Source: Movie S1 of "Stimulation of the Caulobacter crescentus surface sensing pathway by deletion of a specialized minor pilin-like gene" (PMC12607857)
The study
The authors study Tad pili, thin filaments on the cell surface, and how they relate to surface sensing and adhesion. They compare a parent strain with a mutant lacking the gene cpaL.

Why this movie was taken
It shows the parent strain (NA1000 pilA-cys, cpaL intact), the reference for a matching mutant movie. Cells are non-synchronized, so cell-cycle stages are mixed. The major pilin PilA carries an engineered cysteine that binds the dye AF488-maleimide (green), so green reports labelled pilin, in filaments outside the cell or inside cell bodies. No pilus-blocking agent is mentioned for this movie. Labelled cells lie on a 1% agarose pad under a fluorescence microscope (60× or 100× objective). Two green panels are side by side; the caption does not explain them, and they are probably two fields of the same strain. The methods give one image every 3 s for 1 min, but the file's frame count does not clearly match, so timing is unsure. Each panel has a white scale bar of unstated length; no clock is printed.

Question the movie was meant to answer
Do the labelled pili change over time in the parent strain, and if so, how?

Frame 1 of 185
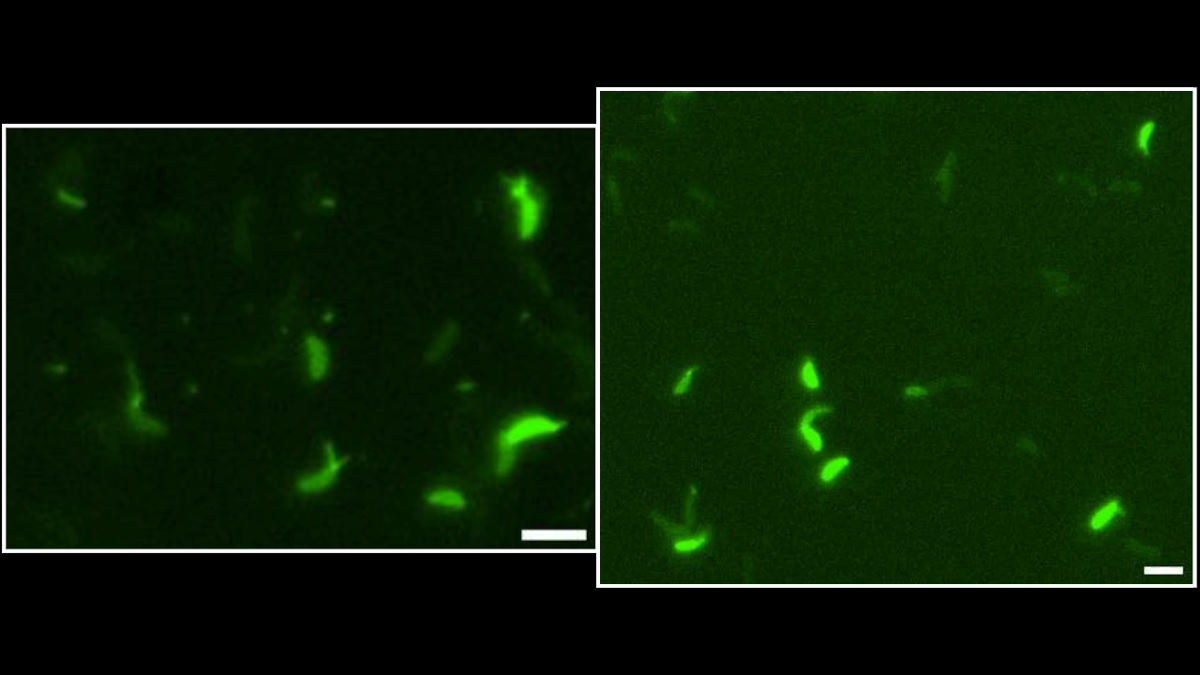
Caulobacter swarmer cells explore surfaces with Tad pili, thin polymers of the pilin PilA that they build at the flagellated pole. From other work, the motor ATPase CpaF drives both extension, adding pilins from an inner-membrane pool at the pilus base, and retraction, which returns them to that pool [PMC11300603]. Retraction pulls the cell toward whatever the pilus tip holds, and resistance to it is thought to signal surface contact and trigger holdfast production. Maleimide dye mainly reaches cysteines exposed outside the cell, so a bright cell body probably contains pilins that were labelled in a pilus and then retracted.

Here many of the well-labelled cells are piliated. In the smaller field, a bent cell carries two projections at one pole, a left cell a long, tapering one, and the upper bright cell a side prong. In the larger field, the cell in the upper corner and several others bear only short polar tips. Other cells are barely labelled, which fits a mixed population, since pili are normally made in the swarmer stage and lost as cells become stalked, though the stages cannot be read here. Two dim, mostly thicker arms beside one bright cell are probably weakly labelled neighbours, as is the dim curved body joined to the middle cell of the cluster. With no blocker mentioned, pili should be free to cycle; this single frame cannot yet show whether they do.

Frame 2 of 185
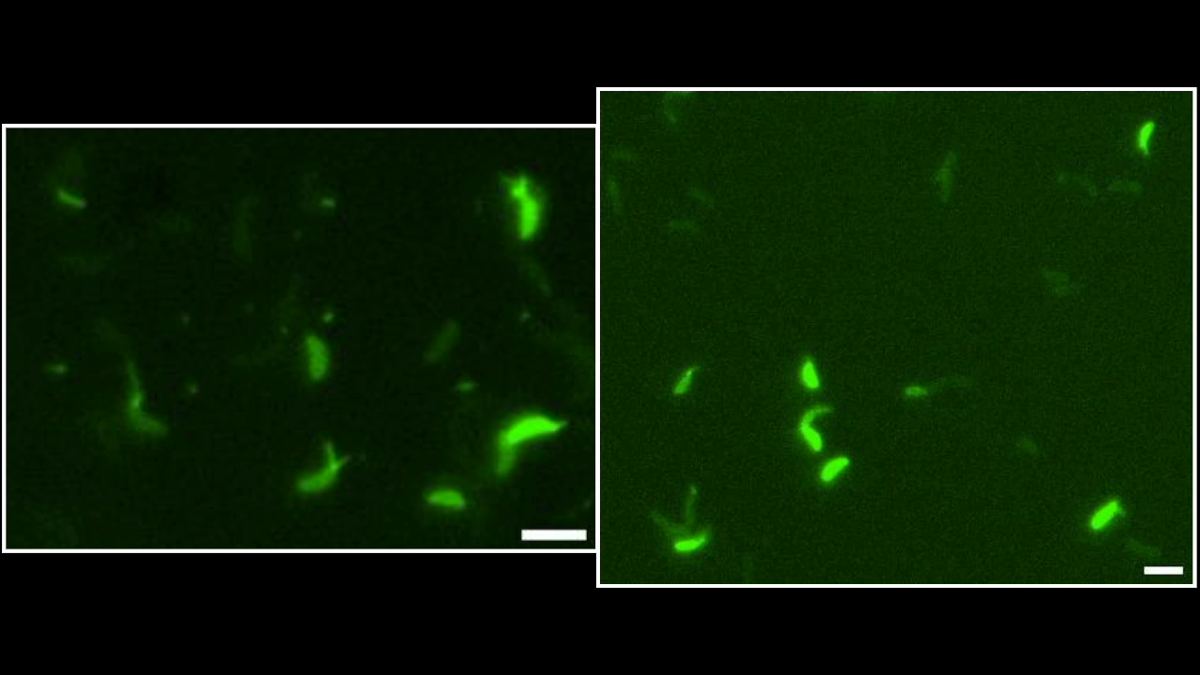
The piliated cells show no extension or retraction here, but no biological time has passed: the two frames hold the same exposure. The bent cell's two projections, the left cell's tapering filament and the short polar tips of the other cells are therefore identical, as are the bright cell bodies.

This does not mean the pili are stalled. In other work, cycles of pilus attachment and retraction in Caulobacter last on the order of ten seconds [PMC9568603], so even one interval of 3 s between true exposures could show part of a cycle. The pair serves only as a baseline: a later change in filament length on a cell that stays put would point to pilus activity rather than cell movement.

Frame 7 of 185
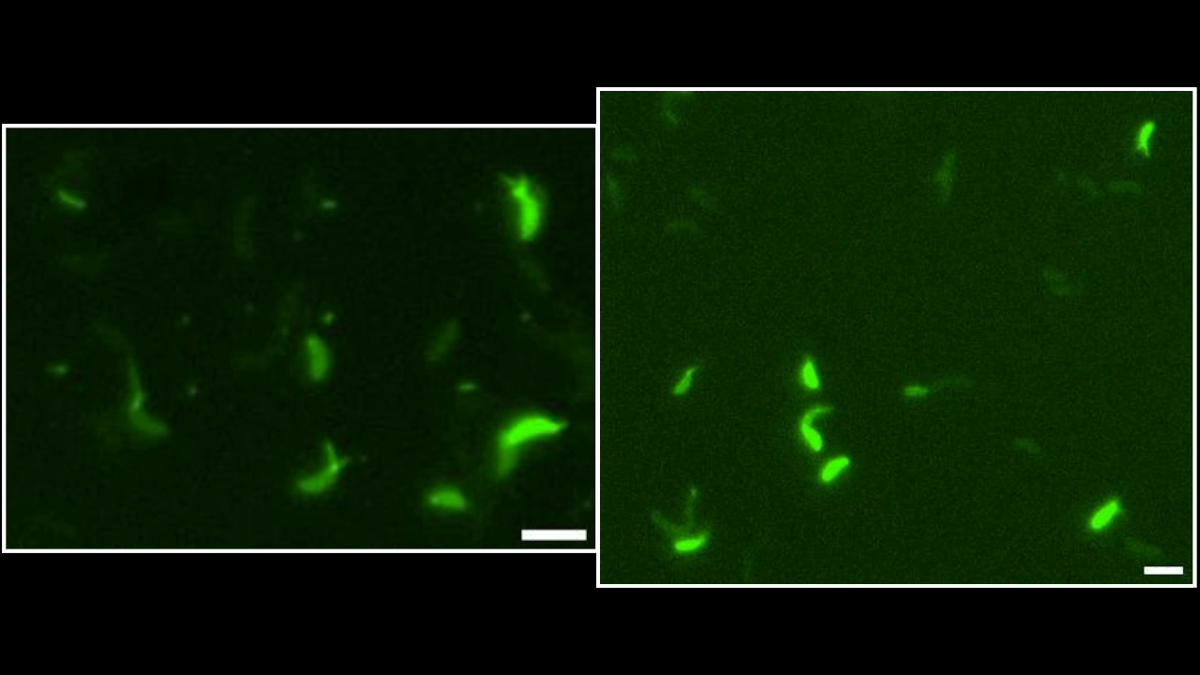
The first pilus activity appears after a single image step, about 3 s if the stated interval holds. The upper-corner cell of the larger field, which had one short polar tip, now sends out a second prong beside it, so its pole is forked. Two filaments at one pole imply at least two active pilus machines, or one filament that had been hidden against the body. At the same time a lone, plump bright cell shortens the small spur at its pole, so growth and loss occur in different cells within the same interval, which a shared focus change would not produce.

Most other piliated cells show no clear change: the bent cell keeps both projections, the left cell its tapering filament, and the upper bright cell of the smaller field its side prong. These filaments could be paused, held at the tip by the agarose, or moving in steps too short to resolve. The cell bodies stay in place, so no pilus is visibly hauling its cell along.

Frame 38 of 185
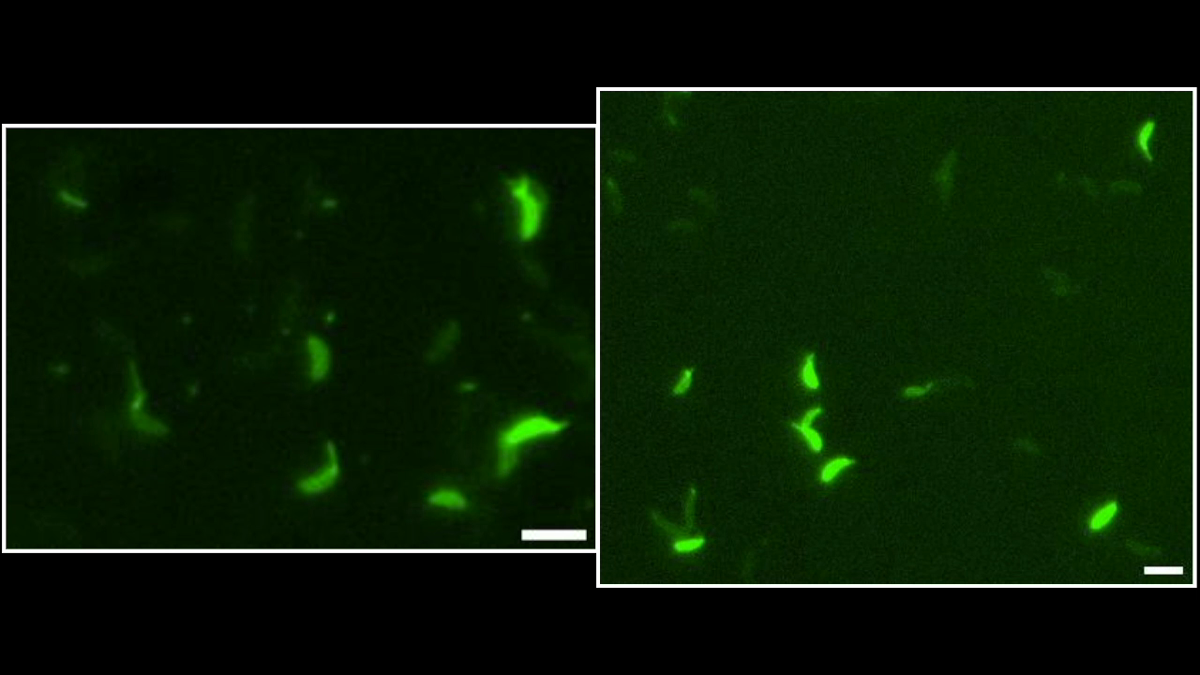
The parent cells are now visibly cycling their pili, over roughly 15 s. At the bent cell's pole, one of the two projections shrinks and is gone within about 6 s while the other keeps its length, so two filaments at one pole behave independently. The upper-corner cell does both things at once: its second prong lengthens, then withdraws, while the main filament keeps growing. The upper bright cell of the smaller field loses its side prong and starts to regrow one in the same place, and the bright cell beside the dim pair loses its polar spur.

In the cluster, the middle cell gains a thin side filament that was absent before, its two neighbours develop narrow polar tips, and the dim curved cell joined to it loses the thin tip at its far end. One isolated cell loses most of its fine polar tip, while the other, next to a dim curved strand, gains one.

Loss in some cells and growth in others cannot be explained by bleaching or a shared focus shift, so retraction and extension probably occur side by side, with pilins returning to and leaving the membrane pool. Any single loss could still be breakage, since labelled pili are known to be fragile [PMC6581867], or a filament swinging out of focus. The bodies hold position, so these pili cycle without visibly hauling cells.

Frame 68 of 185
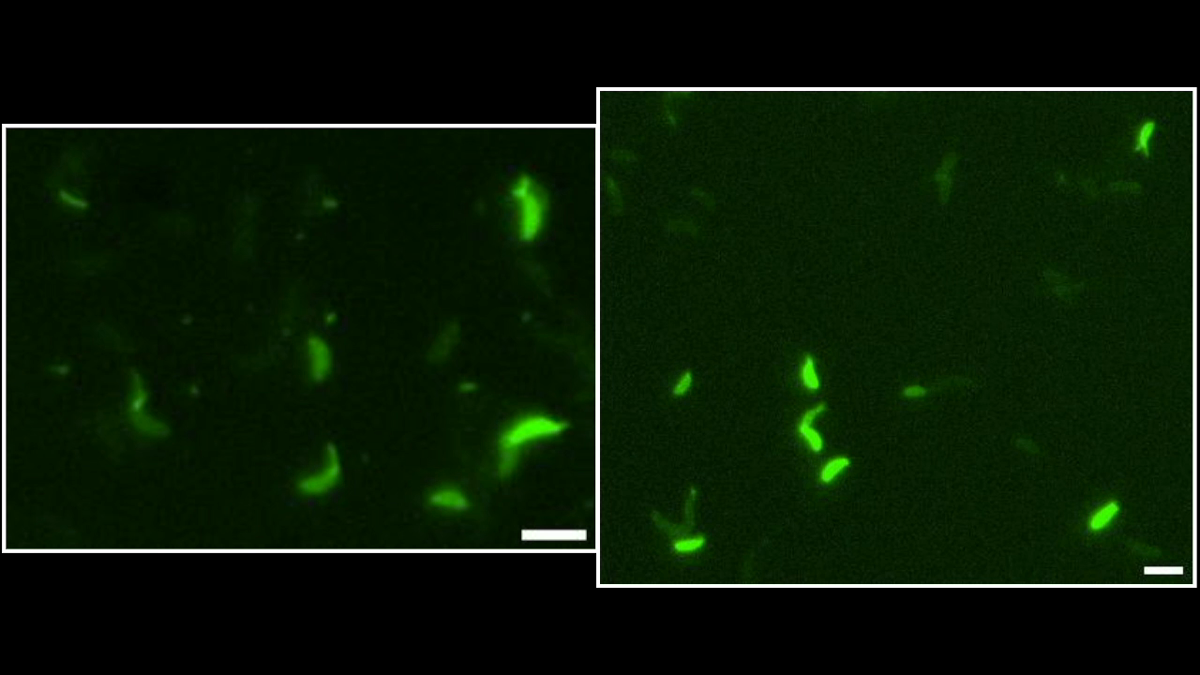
Individual pili now complete a cycle of growth and loss. The upper-corner cell's main filament grows to about half a cell length and then starts to shorten, and as it shortens a second short prong appears beside it, so the pole forks for a second time. The middle cluster cell's thin side filament reaches its greatest length and then shrinks back over several images while its body stays in place. Gradual shortening favours retraction over breakage, which should remove the whole filament at once. The neighbour below loses its narrow polar tip, and the cell above draws its own back.

The smaller field shows the same behaviour: the side prong that the upper bright cell had regrown disappears again, a second loss at the same pole, and the left cell's long filament begins to shorten. Both isolated cells lose their short tips.

If free dye was removed after labelling, a fluorescent new filament suggests that it is built from already labelled PilA, probably recycled through the membrane pool. Rise and fall within roughly 15 s fits other work, in which pilus attachment cycles averaged about 13 s [PMC9568603]. The cells still hold position, so retraction does not visibly haul them.

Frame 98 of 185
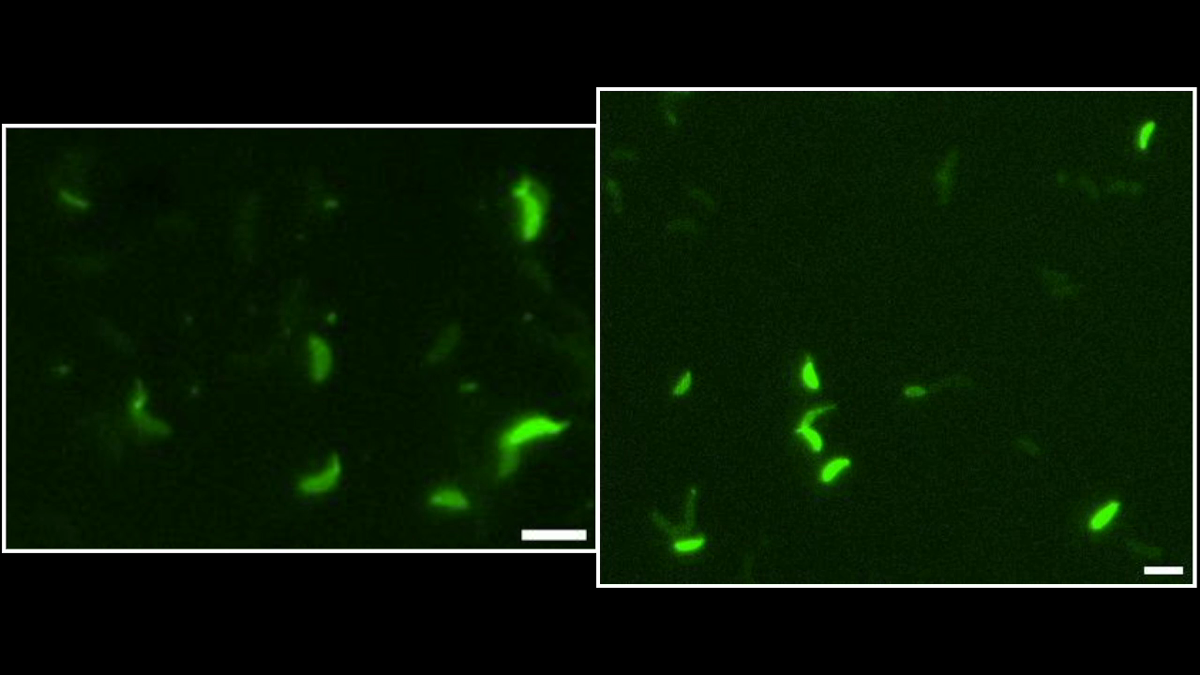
The cells keep cycling their pili independently. The upper-corner cell withdraws both filaments of its fork, but not together: the main one shortens to the body while the second prong is still lengthening, and the prong then goes too, leaving a smooth, bright pole. Growth of one filament during loss of its neighbour suggests separate pilus machines that may share one pilin pool.

In the smaller field, two long filaments shorten in successive images: the bent cell loses nearly half of its upright projection, and the left cell's tapering filament continues to shrink. The left cell's body keeps its label while its filament dims, which fits pilin returning to the cell, although bleaching makes this only suggestive.

Meanwhile, the dim curved cell joined to the middle cluster cell grows a thin pilus outward from its far tip, where an earlier filament had been lost. The middle cell itself shows only a small bump where its side filament had been. The isolated cell beside the dim strand puts out a short tip and loses it again. Renewed growth at poles that had lost filaments favours repeated use of the machinery over one-time breakage. No cell is visibly hauled along, so these retractions probably met little load, or the agarose holds the bodies in place.

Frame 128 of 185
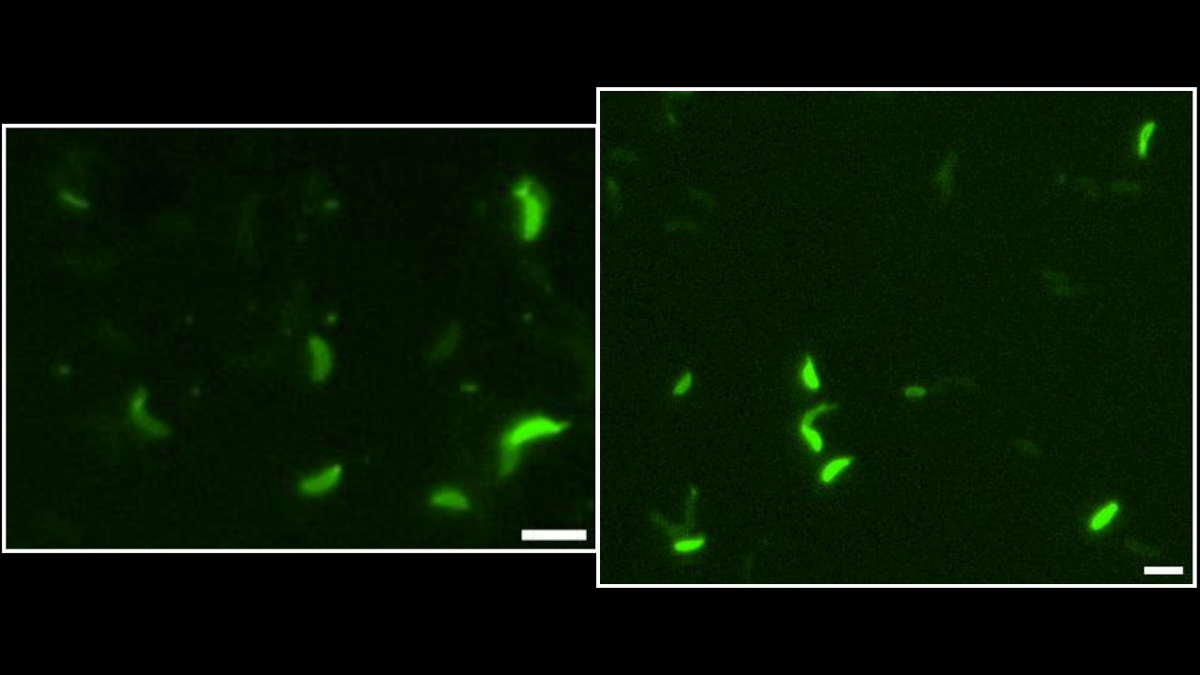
The parent cells keep cycling their pili, with loss and regrowth in different cells. In the smaller field, the bent cell's upright projection shrinks to a pointed pole, completing a shortening that has continued through successive images, and the left cell's tapering filament is reduced to its base. Both therefore withdraw gradually, as expected if pilins are removed at the base, and unlike a filament that snaps off. The bodies they disappear into stay labelled.

In the larger field, the dim curved cell joined to the middle cluster cell extends its thin far tip a little further and then starts to draw it back, while its body is unchanged. The middle cell's small side bump flattens away. In contrast, the lowest cluster cell regains a pointed polar tip at the end that lost one earlier. The upper-corner cell, smooth after losing its fork, becomes slightly longer at the same pole, perhaps from a short new pilus, though a small tilt of the cell would look similar.

Opposite changes in one field again argue against bleaching or focus drift. The cells hold position, so retraction moves pilin without visibly moving them.

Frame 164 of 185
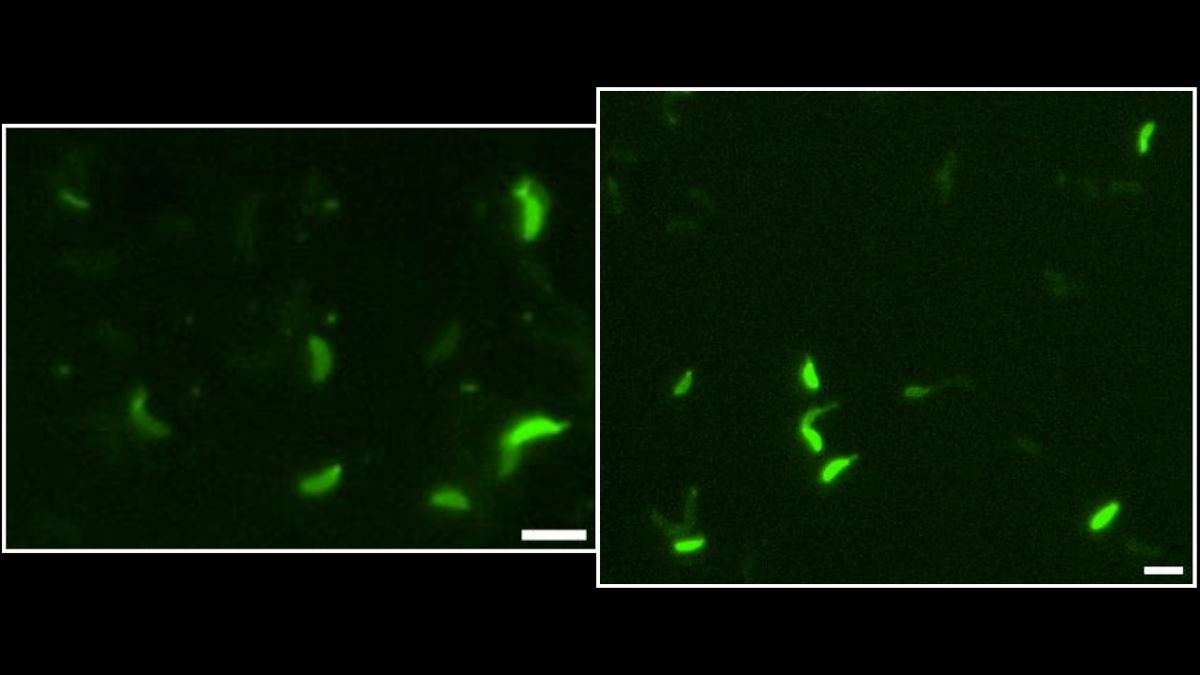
In the larger field the parent cells are still cycling their pili. The lowest cluster cell gives the clearest extension: its polar tip grows over about 15 s into a thin filament roughly a third of a cell length, from the same end that had lost a tip earlier, and has just begun to shorten. The dim curved cell draws its far tip back almost to the body and then extends it again, its second visible regrowth, so this pole clearly still has working pilus machinery and labelled pilin.

The isolated cell beside the dim strand also puts out a short, tapering tip where it had gained and lost one before. The strand beyond it has not changed and is probably a weakly labelled neighbour, so only the part next to the body counts as new growth. The top cluster cell and the upper-corner cell show no change large enough to call. Growth continues in several cells more than a minute into imaging, so illumination and time on the agarose have not stopped the pili here.

The smaller field is held on its final image throughout this interval, so it says nothing about whether its pili paused.

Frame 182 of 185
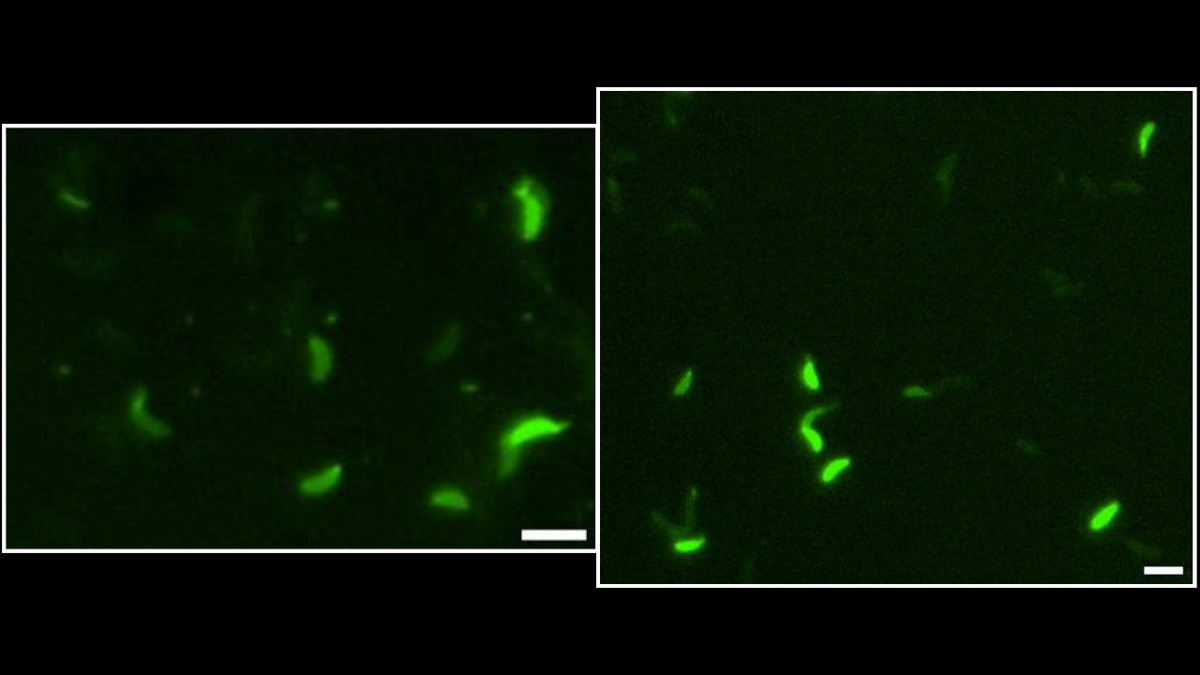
The parent cells are still cycling their pili at the end of the movie, and the lowest cluster cell now gives a clear retraction. Its pointed polar filament shortens by a similar amount in each image and disappears in about 9 s, leaving a smooth, bright body in the same place. Steady shortening fits a filament being disassembled at its base, with labelled PilA returning to the membrane pool, better than breakage, which should remove it all at once. This pole has now built and withdrawn a filament twice.

The isolated cell also loses part of the short tip it had regrown, while the dim strand beyond it stays, supporting the idea that the strand is a separate cell. In contrast, the dim curved cell keeps its far-tip pilus extended, and the upper-corner cell's pole sharpens slightly, perhaps as a short pilus emerges. Different behaviour in one field still argues against bleaching or focus drift.

The smaller field remains a held final image and adds nothing. The larger field therefore supports repeated, unsynchronized pilus cycling in the parent strain, without visible hauling of cells.

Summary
*Caulobacter* cells lengthen Tad pili by adding PilA from the inner membrane and shorten them by returning it, both powered by CpaF [PMC11300603]. Each image is held for six movie frames. The smaller field has 21 images and then freezes at frame 121, which at 3 s per image is the stated 1 min; the larger field runs for 31 images, about 90 s.

In the smaller field, the bent cell loses one prong within about 6 s, keeps the other until about 30 s, and then withdraws it over about 27 s. The left cell's long filament shortens from about 21 to 57 s. The upper bright cell loses a side prong by 9 s, regrows it by 21 s and loses it by 30 s. In the larger field, the upper-corner cell forks, extends its main filament to about half a cell length by 24 s, forks again and is smooth by 42 s. The lowest cluster cell grows and withdraws a polar filament twice, and the dim curved cell beside the middle one loses and regrows its far-tip pilus twice. Cell bodies hold position, so retraction does not visibly haul them.

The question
Yes: labelled pili change over time in the parent strain, by repeated, unsynchronized extension and shortening. Several poles that lose a filament grow another, and loss and growth coincide within a field, which rules out bleaching or focus drift as the main cause. Filaments shorten gradually across successive images, which favours retraction over breakage, although labelled pili are fragile [PMC6581867] and some abrupt losses could be breaks. The left cell's body keeps its label as its filament disappears, which is suggestive of pilin return; the brightest bodies are near display saturation and cannot test it. The movie cannot identify individual pilus bases. In the companion movie, cells without cpaL also extend and shorten labelled filaments over tens of seconds, so CpaL is not needed for cycling as such; whether it changes frequency or speed needs counts from many cells.

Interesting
Two filaments at one pole act separately. The bent cell withdraws one prong while its partner stays still, and the upper-corner cell lengthens one filament while withdrawing the other, in both directions. They may share a pilin pool but have separate machines. Confidence in independent behaviour is moderate to high, in its cause low. Tagging pilus-base proteins while tracking each filament would test whether each has its own motor.

Shortening speeds differ within one field: the bent cell's small prong and the upper bright cell's prong shorten at roughly twice the rate of the two long filaments. The long ones are about as narrow as the short prong, so they are probably pili rather than neighbouring cells. Load on the tip, bundling or motor state could slow them. Confidence in the contrast is moderate, in its cause low. Faster imaging with and without surface contact, and of CpaF mutants, would separate these.

The smaller field ends with fewer filaments, but the larger field still builds one of its clearest pili near 78 s. A general shutdown by light or agarose contact is therefore unlikely; the difference may be chance in few cells or a local contact effect. Confidence is low; counting events over longer movies at several light doses, alongside holdfast staining, would test it.

